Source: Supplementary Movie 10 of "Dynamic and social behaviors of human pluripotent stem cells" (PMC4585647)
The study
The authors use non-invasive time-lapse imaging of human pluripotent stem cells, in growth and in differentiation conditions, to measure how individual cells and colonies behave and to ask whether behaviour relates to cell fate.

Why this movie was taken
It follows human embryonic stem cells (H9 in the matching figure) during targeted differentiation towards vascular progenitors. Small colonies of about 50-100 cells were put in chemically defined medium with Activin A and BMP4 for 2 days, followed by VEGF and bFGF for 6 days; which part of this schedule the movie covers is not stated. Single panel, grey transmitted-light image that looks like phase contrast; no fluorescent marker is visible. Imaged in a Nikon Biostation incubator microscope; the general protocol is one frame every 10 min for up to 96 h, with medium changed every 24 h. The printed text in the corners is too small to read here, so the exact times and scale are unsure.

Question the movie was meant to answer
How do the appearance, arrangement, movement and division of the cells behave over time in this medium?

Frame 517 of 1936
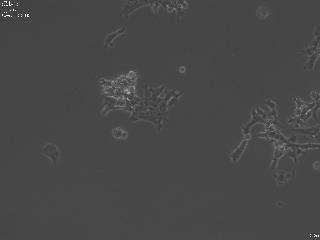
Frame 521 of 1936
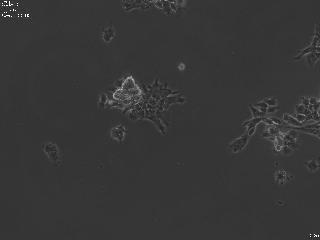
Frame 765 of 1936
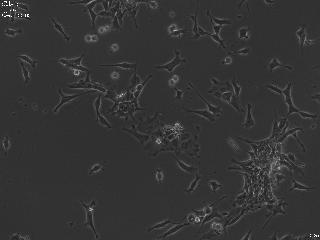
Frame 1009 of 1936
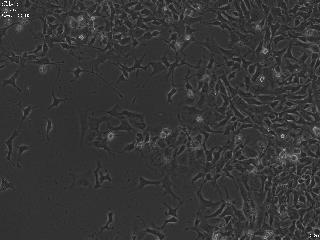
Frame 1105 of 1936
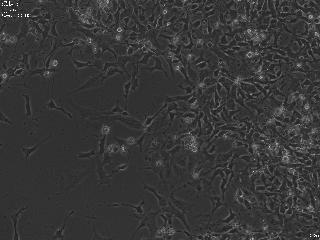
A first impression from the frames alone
Evenly spaced brightening steps may act as a hidden daily clock, near 5 min per frame. Seen: the background brightens at about 517, 1109, 1421 (slight) and 1717. The gaps are about 592, 312 and 296 frames, so the first is close to twice the others. The protocol changes medium every 24 h. If each unit of about 300 frames is one day (inference), the interval is near 5 min. The second field would then last about five days and fit the eight-day schedule, which 10 min per frame does not. The mitoses of about a dozen frames would last about an hour, a more usual length for rounding and respreading. This would turn frame numbers into hours for every event in the notes.

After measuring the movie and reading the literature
Movie frames may be five minutes apart
Brief bright jumps mark pauses in this stem-cell movie and are not a reliable daily clock, but 17 dividing cells compared with 9 in two sister movies that print the time suggest frames nearer 5 minutes apart than the 10 minutes in the Methods.

The flashes are real, four of four. Median brightness jumps at frames 517, 1109, weakly at 1421, and 1717, and also at the start of the file. They are spikes that fade within about a dozen frames. Nothing else exceeds 0.64 grey levels, against 2.5 for the weakest flash, so none was missed near frames 300 or 813. At 1109, 1421 and 1717 the cells also lose continuity with earlier frames, while 517 opens a different view. These look like pauses and restarts of imaging; that feeding causes them is untested.

Are they a daily clock? Four of five sister movies opened print 10 min per frame. In movies 1, 9 and 4a (clock not read in 4a), breaks are 136-140 frames apart, close to a day; in movie 11 they are 327 apart, and movie 8 has only one before its end. Days therefore go unmarked. In the main movie, gaps of 312 and 296 frames equal 26 and 25 h at 5 min, or 52 and 49 h at 10 min. The flashes alone cannot choose, and even spacing needs an unseen event in the 592-frame gap.

Cell division gives a separate ruler. By eye, nine clear divisions in movies 8 and 9 show the rounded mother 20 min before the doublet in 9/9 and 40 min before in 2/9; the main movie shows it four frames before in 15/17 and eight frames before in 1/17. Automated scoring of these events is less sharp: 16/17 and 4/17 in the main movie, 9/9 at 20 min and 4/9 at 40 min in controls (6/9 at the loosest threshold), with p from 0.010 to 0.10 against four frames being 40 min. About 5-6 min per frame is favoured; 10 min is not excluded.

The paper pulls both ways. Methods give 10 min. Fig. 6a panels match frames about 265 (D2), 721 (D5) and 1930 (D8). The first two fit 10 min (1.84 and 5.01 d), the last does not (13.4 d); 5 min gives 0.9, 2.5 and 6.7 d. Cells leave colonies at frames 137-161, matching the Fig. 6b rise just after D1 only at 10 min. Yet the second recording alone would last 9.9 d at 10 min. Supplementary Fig. S5 names Movie 10 but appears to show Movie 9, so it does not calibrate this one.

Verdict: flashes confirmed and instrumental; daily clock unproven; about 5-6 min per frame more likely than not (60%) on separate evidence. This is a timing caution for one movie, not new biology.

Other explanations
(a) 10 min/frame as in Methods, about 30%. For: Methods; Fig. 6a panels at frames about 265 (D2) and 721 (D5), 1.84 and 5.01 d at 10 min; cells leave colonies at frames 137-161, about D1 at 10 min, near the Fig. 6b jump just after D1; control mothers are still round at 40 min in 4/9 to 6/9 by the automated score. Against: the file would last 13.4 d and the second recording alone 9.9 d in an 8-day protocol; D8 panel (about 1930) would be day 13.4; rounding would have to last longer than in the controls. The 312- and 296-frame gaps would be 52 and 49 h, so the spikes cannot separate this from 5 min.
(b) About 6 min/frame: whole file 8.07 d, panels at D1.1, 3.0 and 8.0. Inside the mitosis bracket, not excluded; counted with the favoured reading.
(c) 10-min acquisitions with duplicated frames, effectively 5 min per file frame. Not testable with every 4th frame.
(d) 10 min in the first recording, about 5 in the second. Fits the panel labels best; against it, the first recording gives 8/10 by eye with the mother 4 frames earlier, but 10 events are few.
(e) Lamp or focus flicker unrelated to handling: disfavoured, since 3 of 3 events are also discontinuities in cell position or shape.

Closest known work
PMC4585647 (source, opened): states nominal 10-min imaging and daily medium change; gives no clock for this movie. PMC4110749 (opened, selected passages): nearest independent paper, time-lapse of human embryonic stem cells with times to division and motility; same cell type and approach, but the passages read do not use event spacing or mitosis length to check frame timing. PMC3180452 (not opened, abstract opening only): automated measurement of mitotic duration with the interval known, the reverse use. What is left as new is only a possible timing inconsistency in this one movie and its figure panels; no new biology.

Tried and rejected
Reading the clock: illegible at 320 x 240, no running count seen. Missed spikes near 290-300 and 813: none. First automatic ring picker returned mostly debris and dead cells; doublets were re-picked by isolation and transience and chosen by eye. Automated re-scoring made the mitosis argument weaker than the by-eye score and threshold-dependent, so the probability was lowered from 75% to 60%. Movies 1 and 11 gave no usable clean mitoses; movie 4a was not tried for mitosis. Cell-motion decorrelation was not used, because motility changes with density and fate. Cell-cycle length was not measured. Duplicated frames in the original AVI could not be checked. The earlier draft listed movie 9 frame 178 as a control; the clean event is frame 133.

